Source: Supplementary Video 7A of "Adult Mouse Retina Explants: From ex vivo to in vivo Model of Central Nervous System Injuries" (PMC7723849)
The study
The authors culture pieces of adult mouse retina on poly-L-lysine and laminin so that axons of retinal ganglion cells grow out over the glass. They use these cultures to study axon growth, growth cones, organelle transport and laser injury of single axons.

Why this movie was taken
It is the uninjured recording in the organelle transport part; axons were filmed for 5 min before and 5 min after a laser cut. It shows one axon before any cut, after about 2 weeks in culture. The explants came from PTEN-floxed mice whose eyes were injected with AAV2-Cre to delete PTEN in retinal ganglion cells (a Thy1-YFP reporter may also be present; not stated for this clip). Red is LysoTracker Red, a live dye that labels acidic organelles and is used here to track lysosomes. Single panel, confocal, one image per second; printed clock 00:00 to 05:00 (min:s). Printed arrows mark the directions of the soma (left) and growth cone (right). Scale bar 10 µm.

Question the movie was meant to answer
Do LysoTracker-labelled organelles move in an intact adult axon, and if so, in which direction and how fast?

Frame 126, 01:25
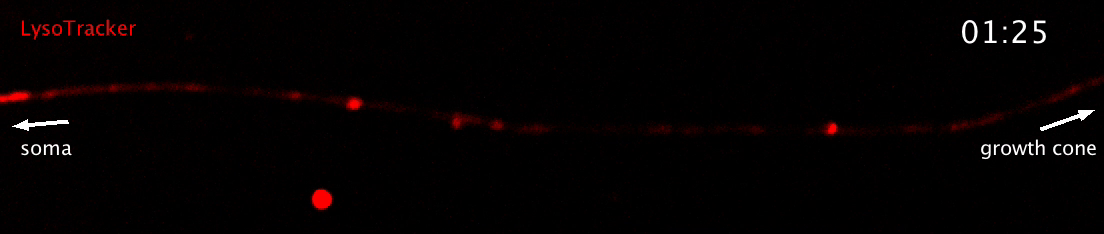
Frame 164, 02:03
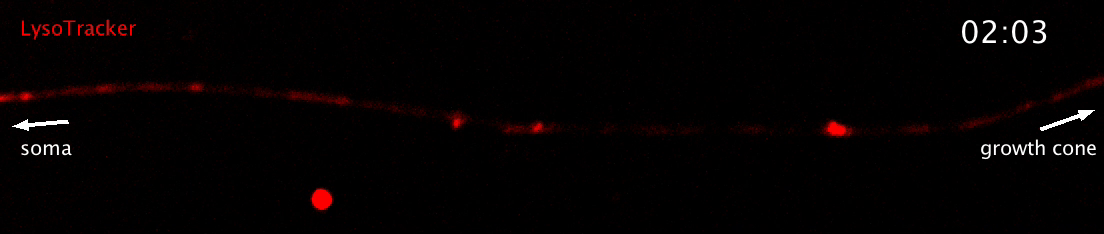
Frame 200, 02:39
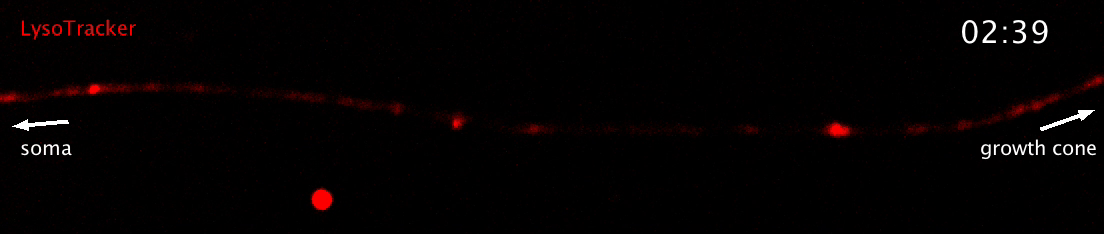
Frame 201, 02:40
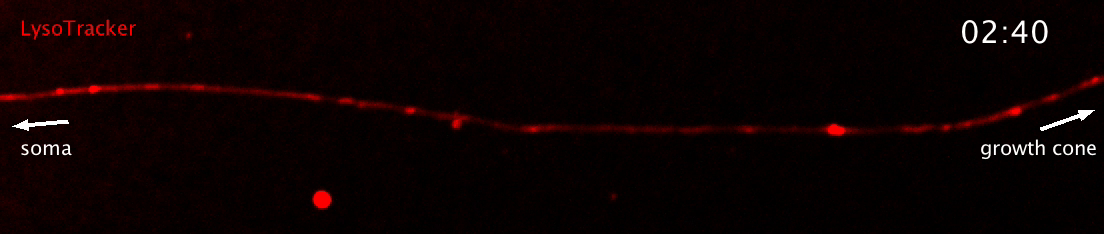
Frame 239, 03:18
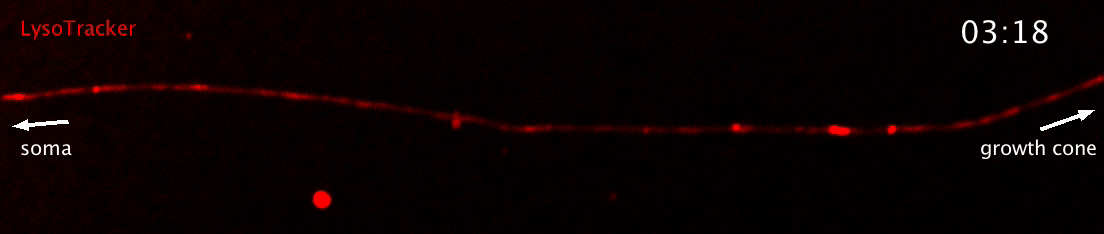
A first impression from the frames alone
Somaward organelles repeatedly stop at a standoff distance of about 4 µm before the held cluster. Seen: at least four somaward organelles pause in nearly the same short stretch before the cluster instead of against it. They are the follower at 01:01-01:09, a dim organelle at 02:53-03:02, a strongly labelled one at 03:16-03:21 and a small spot from 04:29. Their resting points fall within about 2-3 µm of each other. The stretch was already a stopping place at 01:01, before the capture at 01:37, so the two-lobed cluster is not needed to cause it. The notes treat these as separate pauses. Inference: an unlabelled structure, such as a mitochondrion, an ER contact or a microtubule end, may span this stretch. It could hold the cluster at one end and stop dynein cargo at the other. Bright organelles also cross, some almost without delay, so the barrier would be partial.

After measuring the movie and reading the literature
Lysosome stops scatter, no fixed standoff distance
In one nerve fibre, four of eight traced acidic organelles heading for the cell body lingered or turned back within about 5.5 µm of a parked organelle, but at different distances and in different ways, and not demonstrably more often than they stopped elsewhere.

Two tests the claim needs come first. Whether the effect repeats cannot be tested: there is no second intact LysoTracker movie. The proposed cause cannot be tested either, because mitochondria, ER and microtubule ends were not imaged in this axon. A third test, whether pauses cluster at this stretch, did not reach significance.

What is seen: one acidic organelle has parked in an adult retinal ganglion cell axon, and four of eight traced somaward organelles linger or turn back within about 5.5 µm of it. They do so in different ways. The first runs in nearly to contact and reverses towards the growth cone. The second rests 10 s at 3.1 µm. The third rests 6-7 s at 5.4 µm, beside another dim stationary segment. The fourth shuttles, touches the cluster and then passes. Only two of four are plain rests short of the cluster, so a shared standoff near 4 µm is not supported.

Is the stretch special? Pauses occur along the whole shaft. My first test gave 3 of 17 pauses in the stretch, 1.6 expected, P = 0.21, but it cut the follower's track short. With the follower included, 4 of 18 pauses of at least 4 s lie there, 2.1 expected, P = 0.136; counted by run, 4 of 8 against 1.9, P = 0.068. Other duration limits gave P = 0.05-0.33. Dwell per passage is the highest of the windows scanned, though narrowly (7.1 s against 6.7 and 6.3 s elsewhere). Both results lean towards some local hindrance. The stretch was picked after viewing, which flatters these numbers, and planted hotspots of three pauses went undetected. The automatic dwell map found no excess (4 of 101, 4.5 expected).

A hidden structure at a set distance gains little: faint stationary bodies exist near the cluster, but pauses lie no closer to such bands than chance (P = 0.66).

Video 7B appears to be this axon cut at the cluster and is almost motionless; 6A shows mitochondria in another axon. The source paper reports about 50% pausing time; Figure 5M shows pauses, reversals and, by eye, zigzags beside a parked line, with no analysis of pause location in the passages read.

Pausing at microtubule ends (PMC7873188), near stationary bodies (PMC6823667) and on mitochondria in these neurons (PMC6333918) is published.

Verdict, for this one axon: ordinary stop-and-go transport about 62%, crowding by the parked cluster about 25%, a fixed hidden barrier about 10%.

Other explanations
1. The parked organelle or cluster locally hinders passing cargo (crowding), without a fixed distance. For: event 1 turns back nearly against it, event 4 shuttles against it, one organelle is captured, and dwell peaks here; in Fig. 5M some tracks, by eye, zigzag beside a parked line. Against: events 2 and 3 rest 3.1 and 5.4 µm away; excess not significant. A known kind of effect. About 25%.
2. A fixed hidden structure (mitochondrion, ER contact, microtubule end) stops dynein cargo at a set distance. For: a faint stationary shoulder at about 855-870 px and a dim segment at about 905-935. Against: stops do not share an edge; over 17 pauses, distance to dim bands is no smaller than random (18.5 v 17.3 px, P = 0.66). Mitochondria, ER and microtubule ends were not imaged, so the direct test cannot be run. About 10%.
3. Tracking or display artefact. Against: the spots can be followed frame by frame. About 3%.

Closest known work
Nearest opened: PMC7873188 (passages): synaptic vesicle precursors in C. elegans pause repeatedly at microtubule-end sites but mostly cross them (retrograde traversal 0.73). Sites holding already stalled vesicles were excluded because the two causes cannot be told apart. Same: partial, repeated pause sites. Differs: animal, cargo, mapped sites; here no hotspot is demonstrated.
PMC6823667 (passages): review stating that stationary cargo, mitochondria and actin-rich regions slow or stall passing cargo (citing Che 2016, Sood 2018). Same: cargo held up near a stationary body. Differs: no fixed distance.
PMC6333918 (passages): late endosomes often pause on mitochondria in retinal ganglion cell axons; LysoTracker pausing scored. Same: neuron type and cargo. Differs: mitochondria imaged, embryonic axons.
PMC4695265 (Che 2016, cargos slow when crossing stationary organelles): could not be opened; title only.
Left as new: only a fixed standoff distance, which the measurements do not support.

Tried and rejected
Common standoff near 4 µm: rejected, closest approaches and rests run from contact (0.9 µm) to 5.4 µm. Pause hotspot: not demonstrated, though the corrected test leans further towards it than my first one (a check P = 0.21; a check P = 0.136 for pauses, 0.068 for runs). Pauses tied to dim bands: no association. 7B as control: rejected; by the shared debris disc (shift 33 px) the cut asterisk at about x = 875 falls at about 841 in 7A, on the cluster. The automatic asterisk position (887) was contaminated by the drawn outline; taken at face value it would fall at about 854, still at the cluster.

